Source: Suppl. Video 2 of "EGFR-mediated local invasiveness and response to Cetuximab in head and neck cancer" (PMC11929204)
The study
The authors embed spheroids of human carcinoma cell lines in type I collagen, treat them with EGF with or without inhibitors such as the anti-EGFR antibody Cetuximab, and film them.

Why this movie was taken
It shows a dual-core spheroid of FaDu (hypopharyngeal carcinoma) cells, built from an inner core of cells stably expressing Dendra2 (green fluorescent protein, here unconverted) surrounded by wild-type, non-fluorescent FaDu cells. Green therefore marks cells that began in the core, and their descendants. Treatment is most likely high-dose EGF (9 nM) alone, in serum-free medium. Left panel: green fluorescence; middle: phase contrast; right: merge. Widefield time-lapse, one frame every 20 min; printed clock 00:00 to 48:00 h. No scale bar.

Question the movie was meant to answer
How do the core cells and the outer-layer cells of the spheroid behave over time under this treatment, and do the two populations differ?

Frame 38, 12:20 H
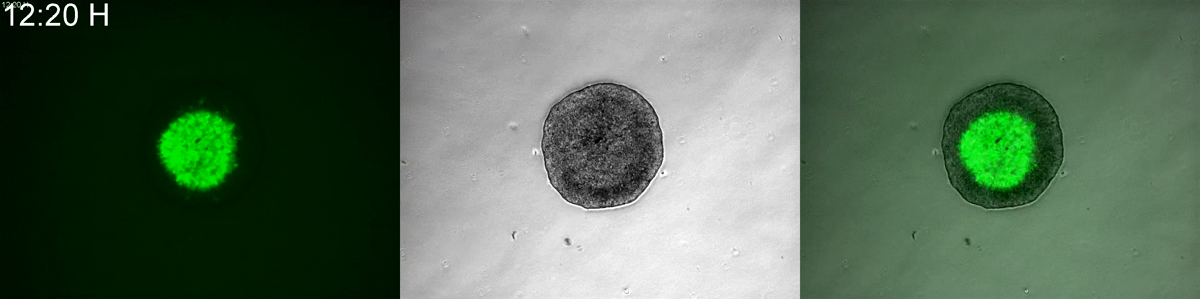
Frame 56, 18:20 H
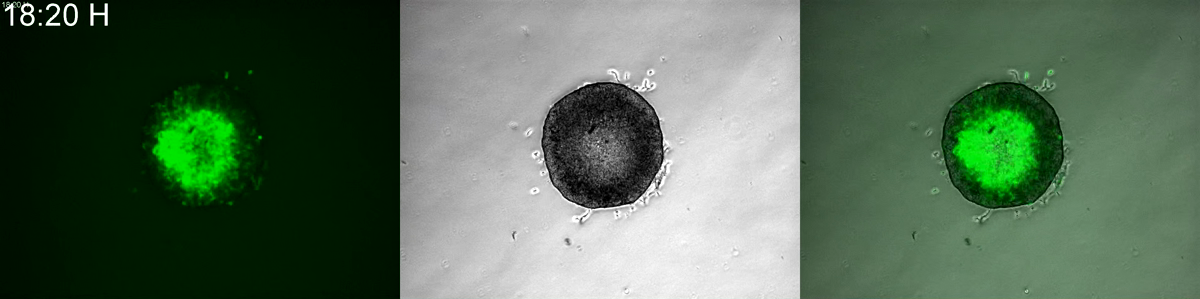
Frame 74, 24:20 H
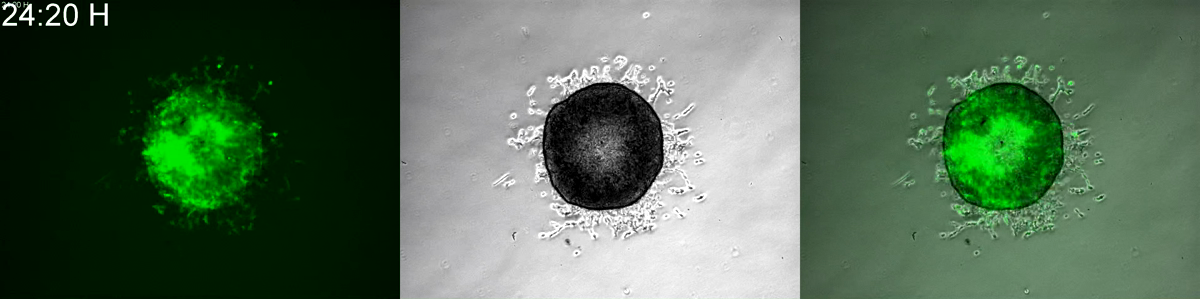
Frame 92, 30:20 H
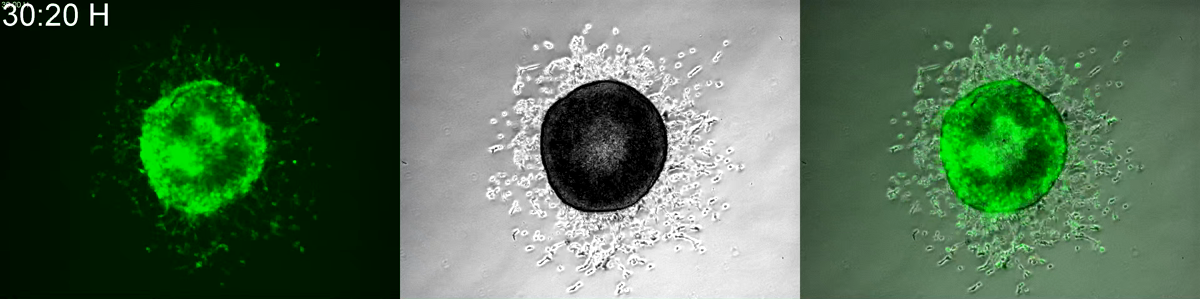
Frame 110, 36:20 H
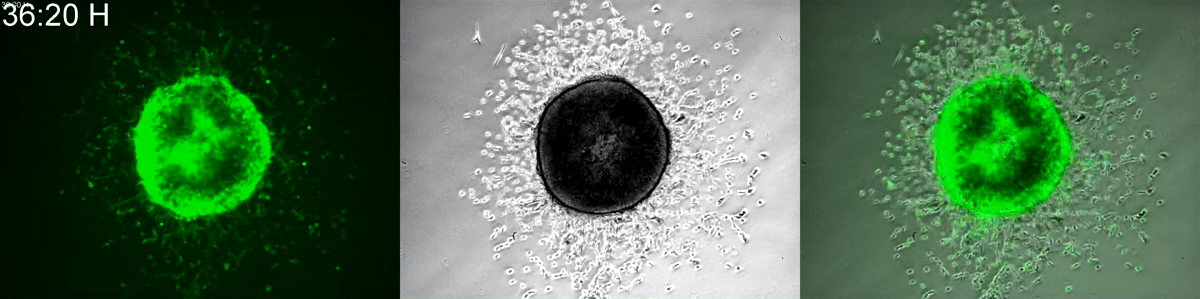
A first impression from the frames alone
Two neighbouring inclusions act as natural tracers: one is carried from core to rim, the other stays put. Seen: from 00:00 the core holds two small dark marks close together. They stay together until about 15:00. One then moves steadily outward, covering most of the distance to the rim by about 31:20 as a thin slit lying roughly parallel to the rim. The other remains near the centre into the last hours. The notes mention only gaps in the core. Inference: if the slit lies inside the tissue, neighbouring core material diverged, moving outward on one flank while the centre stayed still. Such a coherent, nearly straight drift over many hours suggests bulk tissue flow carrying cells outward, in addition to individual crawling. It begins as invasion accelerates, so the flow may replace shell cells that have left. The slit's tangential orientation would fit radial compression against the rim. Alternative: the slit is opaque debris on the spheroid surface, dragged by the surface cells.

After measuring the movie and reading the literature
Opaque speck drifts outward in dispersing tumour ball
In the one tumour-cell ball available, an opaque speck near the middle moved to the edge over about 18 hours after growth-factor treatment while a smaller one shifted only slightly, but the visible core cells around the speck did not move with it, so it does not show that the core flows outward.

What the claim needs first. It needs the visible core tissue to move with the speck, and that came out against it. It also needs the speck's depth, a repeat, and an untreated or inhibited spheroid with similar marks; none of these is available.

The spheroid has a green core inside an unlabelled shell. EGF makes cells leave from about 13-15 h. Two small dark marks sit near the centre from the first frame. The larger stays about 9 pixels from the centre until about 13 h, then moves along a nearly radial path to 59 pixels at 32:00, with the rim near 65. The smaller shifts about 8 pixels when the first one starts, then holds. They are the same objects throughout, in two renderings, and the background does not drift in that period. So the observation is real: 1 of 2 marks, in one spheroid.

Both marks are dark in transmitted light and in fluorescence. They are opaque objects and not merely unlabelled gaps. Inference: a small object that blocks up to two-thirds of the green light probably lies on or near the side facing the objective. The slit was tangential from the first hours, so compression at the rim is not needed.

The first reader read it as tissue flow out of the core. Of 53 green features tracked within 18 pixels of the mark, only 2 kept 60% of its velocity. The average texture around it was also slower. By the reader's own criterion this speaks against bulk core flow. It is not absolute: in one interval the texture test was ambiguous, and a control showed that haze can hide a moving layer.

Labelled material in the outer zone does move outward: 48 of 62 features in frames 60-80, none inward, on all sides. Nearer the centre the directions are mixed. Slow outward drift existed before egress, and crawling was not separated from cohesive flow.

I conclude that this is most likely surface debris transported by cells not visible in green, either a thin shell layer or a few crawling cells. The carrier was not seen.

There is no replicate: the other EGF panel is the same spheroid, and the Cetuximab spheroid has no comparable mark. The paper states that core cells invade and shows stills in Fig. 1C, without tracks; its supplement texts add nothing on this. Radial motion at the edge with a slow centre is already known, as are particles as tracers of inward flow. What is new is one speck in one spheroid.

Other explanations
1. Bulk flow through the core carries A, the first reader's inference (about 12%). For: a directed, near-radial path; labelled features at 35-55 px do move outward (frames 60-80: 48 of 62 outward, 0 inward). Against: the reader's own refutation test came out against it (2 of 53 neighbours co-move); at 20-35 px in frames 43-60 bright features are mixed, 8 outward and 5 inward of 17, median 0.01 px/frame; the opposite flank does not mirror A at the start. Haze prevents complete exclusion.
2. One or a few crawling cells drag A (about 30%, included in the 75% above). For: A outpaces nearly all neighbours and only 1 of 2 marks travels. Against: directed for 18 h with orientation nearly kept.
3. A is itself a dark or dying cell inside the tissue (about 8%). For: same mobility argument. Against: opaque in phase from the first frame.
4. Debris in the collagen under the spheroid, moved by gel deformation (about 4%). Against: no shift of the background outside the spheroid.
5. Stage drift, splice or two different marks (about 1%). Against: checks.

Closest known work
Nearest: PMC4791242 (opened by keyword), HT1080 spheroids in collagen, over 150 cells in 7 spheroids: peripheral cells move persistently and radially, cells near the centre do not. Same: radial motion confined to the outer zone, slow centre. Differs: fibrosarcoma, tracked cells, no inclusion, no EGF. What is left as new here is one opaque speck travelling from near the centre to the rim in one EGF-treated FaDu spheroid.
PMC12442610 (opened by keyword): fluidised breast spheroids wetting a substrate, with a velocity gradient from core to front; 2D wetting and a different trigger.
PMC7455028 (opened by keyword): model of the Dorie microbead experiments; inert particles carried inward, with cells, in growing spheroids. Same tracer logic, opposite direction.
PMC13639091 (opened by keyword): vimentin, spheroid fluidity and collective streaming in collagen; no inert tracer in the passages read.
PMC11665421, PMC12242829: abstract openings only.

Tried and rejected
- Co-motion with labelled neighbours: run by ring texture and by feature tracking; came out against bulk core flow.
- Specificity to EGF-driven egress: not testable. The Cetuximab shell is unlabelled; only its core was compared, and the inner EGF core, apart from A's sector, is nearly still too. Slow outward drift already exists before egress: radial-velocity medians 0.05-0.18 px/frame in frames 20-43, and 25 of 43 bright features at 8-55 px outward with 2 rightly counted as inward (a check sums: 22 of 43 outward, 2 inward). The later outer-zone motion is thus an increase, not a clean onset.
- Outer-zone drift may include crawling single cells and a bias from the brightening rim; cohesion was not tested.
- Phase texture tracking gave zero everywhere, including where A moves: uninformative.
- Depth of A: cannot be measured in widefield.
- Outline growth as cause: rim grows only about 62 to 66 px while A moves about 50 px.
- Micrometre scale: not attempted.
Correction to the line above: the pre-egress bright-feature count to use is 22 of 43 outward and 2 of 43 inward.

